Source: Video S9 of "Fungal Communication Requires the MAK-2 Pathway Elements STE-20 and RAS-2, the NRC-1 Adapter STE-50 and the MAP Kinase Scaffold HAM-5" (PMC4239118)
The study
The authors look for proteins that work with the MAK-2 MAP kinase cascade in cell-to-cell communication of this filamentous fungus, using affinity purification with mass spectrometry, yeast two-hybrid tests, mutants and live imaging of GFP fusions.

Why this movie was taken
It is part of the characterisation of the small Ras-type GTPase RAS-2. A mature hypha of an established colony is filmed at its tip, expressing a functional GFP-RAS-2 fusion. Green is GFP-RAS-2; no second marker is visible in this movie. Single panel, spinning disc confocal, 63x water objective. 26 frames; the printed clock, read as minutes:seconds, runs from 0 to 05:59.990, about 14 s per frame if evenly spaced (the methods give 20 s as the general interval). No scale bar is visible; whether frames are single planes or projections is not stated.

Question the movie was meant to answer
Where is GFP-RAS-2 found in a mature hypha and its tip, and does its distribution change over time?

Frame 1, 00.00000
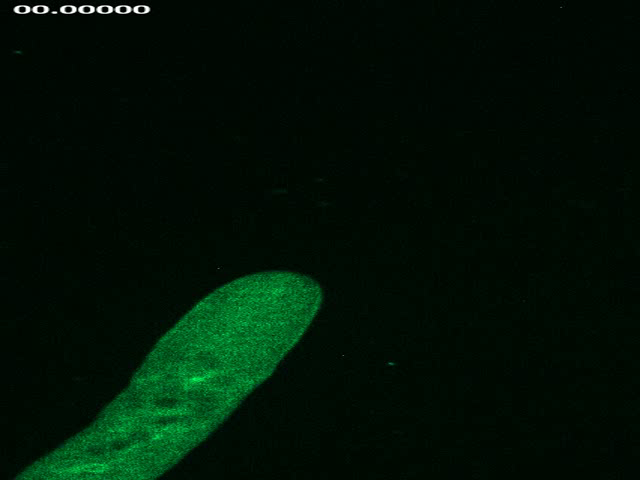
A mature Neurospora hypha is a wide, turgid tube that extends only at its apex. Motors carry secretory vesicles along microtubules and actin to the Spitzenkörper, a vesicle cluster beneath the tip, and exocytosis there adds membrane and wall while turgor drives expansion. Cytoplasm, nuclei and other organelles stream forward from the older hypha behind. RAS-2 is a small GTPase that switches between GDP- and GTP-bound states; Ras proteins usually carry a C-terminal lipid that lets them signal from membranes. The movie asks whether GFP-RAS-2 gathers at the plasma membrane, the growing tip or internal compartments, and whether that pattern shifts over six minutes.

At the start, GFP-RAS-2 fills the cytoplasm right up to the rounded apex, so much of the pool is probably cytosolic or on membranes too fine to resolve. No rim lines the dome, but a faint line along both flanks just behind it is about 10% brighter than the cytoplasm beneath, which suggests a small plasma membrane pool. The dome edge is soft, so a thin rim there could be blurred. Farther back, organelles that exclude the fusion leave dark oval gaps, probably nuclei or vacuoles, and these are absent from the apical region. Brighter streaks beside them suggest that some RAS-2 sits on endomembranes, although without a second marker their identity is open. Whether the tip is growing cannot be judged from one frame.

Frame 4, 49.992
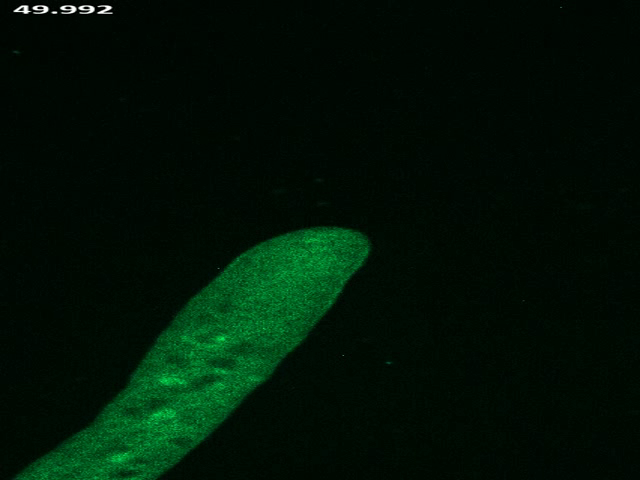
The hypha is growing, which settles the question left open at the start. Its apex advances by roughly two-thirds to three-quarters of a hyphal diameter in 50 seconds, while bends in the older side wall and specks outside the cell stay put, so wall and membrane are being added at the tip rather than the whole tube drifting.

The organelles move forward too: dark bodies and bright RAS-2 patches shift toward the apex, and more bright patches now occupy the region behind it. Bulk cytoplasmic flow, motor transport or both could carry them. They still stay out of the apical zone, about one and a half diameters long, so the hypha maintains this organization as it extends.

GFP-RAS-2 remains spread through the cytoplasm and keeps filling the new apex. The faint line along both flanks travels forward with the tip and still does not cover the dome, so the membrane there does not lose it as new wall forms. A faint patch beneath the dome might be RAS-2 on vesicles near the Spitzenkörper, but it is too weak and variable to call stable tip recruitment. Growth at this pace therefore does not visibly require a concentrated apical RAS-2 pool.

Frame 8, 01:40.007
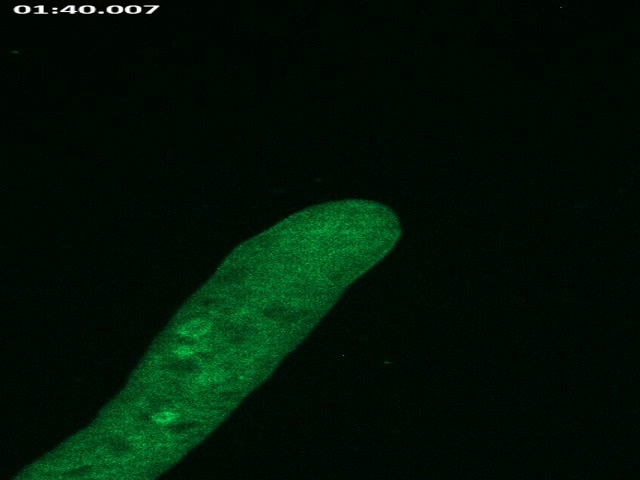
The hypha's extension has slowed: the apex advances by only about four-tenths of a diameter in 50 seconds, little more than half its earlier pace. Less vesicle delivery or exocytosis at the apex could cause this, but neither is labelled here.

GFP-RAS-2 labels the outline of some internal compartments, which makes an endomembrane location more convincing: the brightest patches now partly resolve into oval rings. Such rings could be RAS-2 on vacuolar or prevacuolar membranes, or on ER and nuclear envelope. Dark bodies beside them lack bright outlines, so only certain organelles carry the signal.

Patches farther back move forward faster than the tip, one farther forward roughly keeps pace, and the leading ring hardly advances beside the wall. Flow that falls in speed toward the tip could explain part of this, but a nearly stationary ring points to tethering or organelle-specific transport as well. The apical zone is not strictly closed, because faint dark bodies briefly reach nearer the dome along one flank.

A shoulder on one flank and a concave bend opposite suggest that wall insertion has shifted off the older axis, probably as the Spitzenkörper steers. RAS-2 beneath the dome remains diffuse, its faint patches shift and fade, and the thin line along the flanks stays weak.

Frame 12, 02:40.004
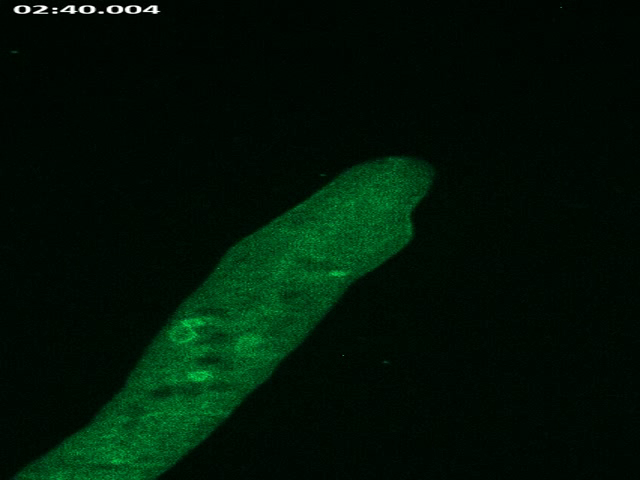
The hypha is now restricting growth to part of its apex. One flank of the dome flattens and begins to indent by about 2:00, leaving a shoulder that barely advances while the other side extends as a narrower tip by over half a hyphal diameter, a little faster than before. This strengthens the steering idea: the Spitzenkörper has probably moved aside, and wall there stiffens as exocytosis drops. An obstacle, or an early tip split with the shoulder as a second apex, could also explain it.

GFP-RAS-2 fills the new tip diffusely without marking it out. The faint leading edge could be a thinner or out-of-focus dome. The thin line along the indenting flank is clearest at 2:00 to 2:10 and remains at 2:40, about a tenth brighter than the cytoplasm beneath, so RAS-2 probably lies at the plasma membrane where growth has stalled. The same flank carried such a line before it stalled, so this is not new recruitment.

One RAS-2 compartment resolves as a clear ring with an unfilled lumen, and by 2:30 a smaller ring lies against it. In Neurospora tips, prevacuolar compartments look like rings or horseshoes under vacuolar membrane markers and change shape within seconds (PMC10124863), so such a compartment is a better candidate than a tubular network. It stays near the side wall while a rear patch moves forward past unlabelled bodies, so the organelles do not simply share one uniform flow.

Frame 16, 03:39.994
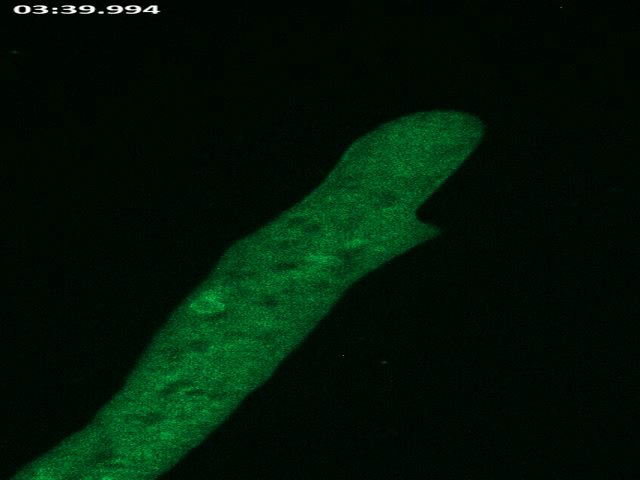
The hypha is branching at its tip: the stalled shoulder has become a second growth site. It barely moves until about 2:50, sharpens by 3:10, then lengthens fastest after 3:20 into a tapered spur. The notch between the two tips hardly shifts, which suggests that wall there has set while exocytosis continues on either side. This favours the earlier tip-split alternative over simple steering or an obstacle. In Neurospora branching apically on agar, extension slows as the Spitzenkörper retracts and vanishes before two new ones form (PMC6613077); the slowing between 0:50 and 1:40 fits that, though no Spitzenkörper is labelled here. The main apex keeps advancing, by about two-thirds of a hyphal diameter, and regains a broad dome.

GFP-RAS-2 enters both tips diffusely and marks neither; the spur's dimness may simply reflect its thinness. Branch initiation therefore comes without visible RAS-2 recruitment, while the faint line persists along the flanks behind the main dome.

Unlabelled bodies now reach the fork, following the tip forward. The paired RAS-2 rings start to creep forward, more slowly than the apex; the larger stays a clear ring while the smaller blurs. Other bright compartments fade, by remodelling or by leaving focus.

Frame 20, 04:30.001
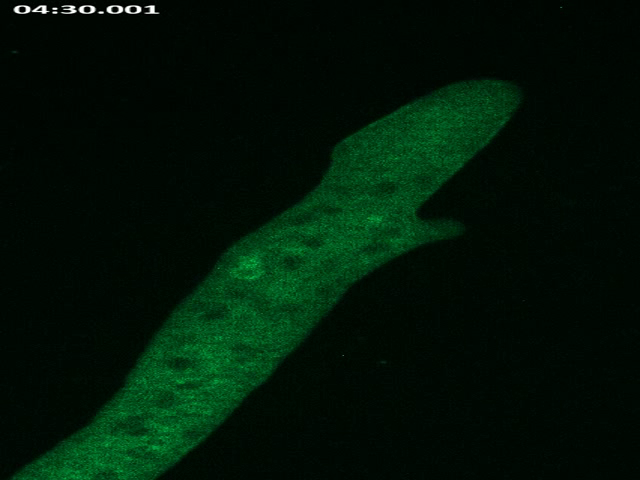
The hypha is widening at a third site while the first two extend. By 4:20 the wall on the flank opposite the spur forms an angular shoulder overhanging a concave bend. It has bulged outward more and more slowly since this stretch of wall left the dome, so insertion there never fully stopped. It may become another branch, but an earlier shoulder farther back on the same flank, formed by 1:40, set without growing out, so it may only record a change in tip width or heading. The main apex narrows and advances by about half a hyphal diameter, slowly until 3:50 and then faster. The spur grows about a third to half as far and rounds into a blunt finger, as expected of an established tip, while the notch stays fixed.

GFP-RAS-2 fills all three sites diffusely, without visible recruitment to either tip or to the shoulder.

The paired RAS-2 rings now roughly match the apex's pace along the side wall, so their earlier lag was temporary. Unlabelled bodies pass the fork into the main tip, and one or two lie near the spur's base, but none is visible inside the spur, perhaps because it is too narrow or draws little cytoplasmic flow.

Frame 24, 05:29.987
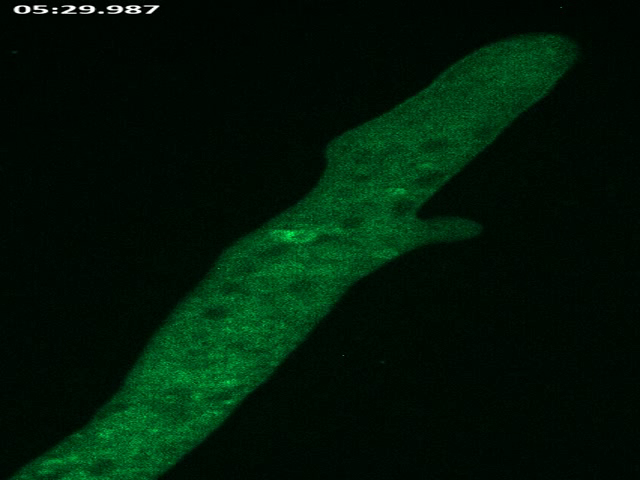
The hypha is settling into a dominance pattern: the main apex keeps most of the growth while the two side sites continue slowly. The main tip advances steadily by about three-quarters of a hyphal diameter under a full dome. The spur adds a quarter as much at most, a smaller share than before, and the rear shoulder swells slightly, deepening the bend below it, so it has not stalled. The main tip probably captures most of the vesicle supply, though the spur may simply not yet have a mature Spitzenkörper.

Bulk flow seems to follow the same route. Unlabelled bodies round the notch, pass the spur's base one or two at a time and continue into the main tip. None is visible inside the spur.

The paired RAS-2 rings are sharp at 5:00, lying one ahead of the other along the wall. By 5:30 they lie side by side across the hypha as they near the fork, still joined and moving somewhat slower than the apex, so the pair has probably turned as a unit; flow past the wall could rotate it. RAS-2 still shows no enrichment at any growth site.

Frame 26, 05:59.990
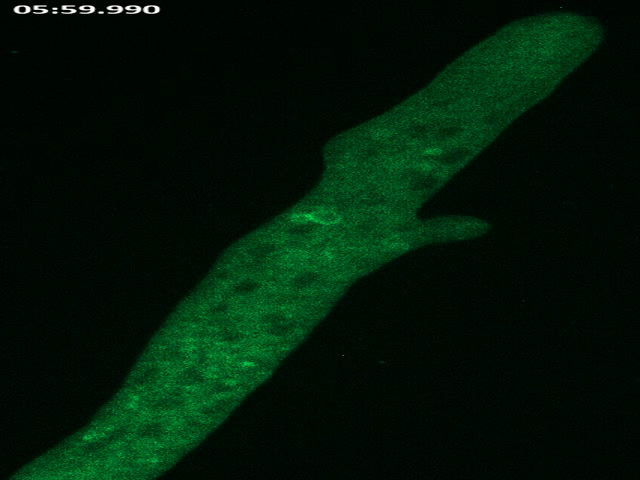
The hypha keeps feeding one dominant tip: the main apex advances steadily by roughly a third of a hyphal diameter in 30 seconds, the spur lengthens by about a quarter as much, and the rear shoulder barely changes, so that third site may be stalling after all.

Organelles follow the main tip. Small RAS-2 bodies past the fork advance among unlabelled neighbours by the wall; two similar bodies lie close together, so neither can be linked securely across frames, and no overtaking can be claimed. The unlabelled bodies by the wall move at about the apex's pace, and the organelle-poor zone remains roughly one and a half diameters long.

The paired RAS-2 compartment is still two joined lobes, one a clear ring with an unfilled lumen, and it keeps pace with the apex. RAS-2 on a membrane-bound compartment, probably vacuolar or prevacuolar, remains the best reading.

Over six minutes, GFP-RAS-2 stays mostly diffuse with a mobile endomembrane pool and a faint line along the subapical flanks that advances with the tip. Its compartments move and change shape, but neither extension nor branching brings visible enrichment at a tip; brief or very small pools could be missed.

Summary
A Neurospora hypha extends by delivering secretory vesicles to its apex, where exocytosis adds membrane and wall while turgor expands it. Here the main apex advances about four hyphal diameters in six minutes (3.6 to 4.5; the display seems stretched sideways), and the older side walls stay in place.

Growth slows and then becomes divided. From 0:50 to 1:40 extension falls to little more than half its first rate, then partly recovers. By 1:40 a shoulder marks one flank, where it sets; from about 2:00 the other flank of the dome indents. The stalled region below that indentation sharpens at about 3:10 and lengthens into a spur after 3:20, while the notch stays fixed. A third swelling is evident behind the apex from about 4:00 and slows by the end. The main tip keeps most of the growth, probably because it captures most vesicles.

GFP-RAS-2 fills the cytoplasm throughout, outlines some compartments, and faintly lines the subapical flanks. The compartments move forward at varying speeds and change shape. Unlabelled bodies, perhaps nuclei or vacuoles, follow the main tip but leave an organelle-poor zone of about one and a half diameters beneath the dome.

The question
The movie answers the question partly. GFP-RAS-2 is mainly diffuse in the cytoplasm and reaches the apex in every frame. A smaller pool lies on internal compartments, seen as rings from 1:40 and as a joined pair from 2:30 to 6:00. A third, weak pool follows the cell edge along both flanks behind the dome, 3 to 11% brighter than the cytoplasm just beneath on the branching side, and moves with the tip; it probably lies at the plasma membrane, where Aspergillus RasA is also found (PMC5879109). It is not seen over the dome and is weaker in older wall, though focus could hide it there. No lasting enrichment appears at the main tip, the spur or the third swelling. The broad pattern persists. Mean fluorescence falls by about a quarter, consistent with bleaching, so dimming does not show loss of RAS-2. Without membrane or organelle markers, neither the edge line nor the rings can be identified. GFP also does not report RAS-2 activation.

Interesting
1. The apex slows before it divides its growth, and the spur lags before extending. In Neurospora branching apically on agar, the Spitzenkörper disappears and two new ones form (PMC6613077), which could explain both. I am confident of the slowing and branching, not of this cause. FM4-64 or a tagged exocyst protein would test it; filming at lower light would show whether illumination provokes branching.

2. RAS-2 outlines only some organelles, and one ring becomes a joined pair that turns and persists. Neurospora tips contain ring- or horseshoe-shaped prevacuolar compartments (PMC10124863). RAS-2 could signal from them, or the fusion could be undergoing turnover. Membrane location is likely, prevacuolar identity only moderately so. RAB-7, a nuclear marker and a RAS-2 lipidation mutant would help.

3. The edge line lies behind the dome rather than over it. RAS-2 could be recycled there, since Neurospora has a subapical endocytic collar (PMC3365027), or the line may simply show where the membrane is in focus. I am fairly sure of the line, unsure of its limits. A membrane dye and a focal series, with fimbrin as a collar marker, would decide.

4. Unlabelled bodies pass the spur and enter the main tip, yet none is visible inside the spur. Narrow width, weak flow or selective transport could exclude them. Labelled nuclei, flow tracking and microtubule inhibition, with longer filming as the spur widens, could separate these.

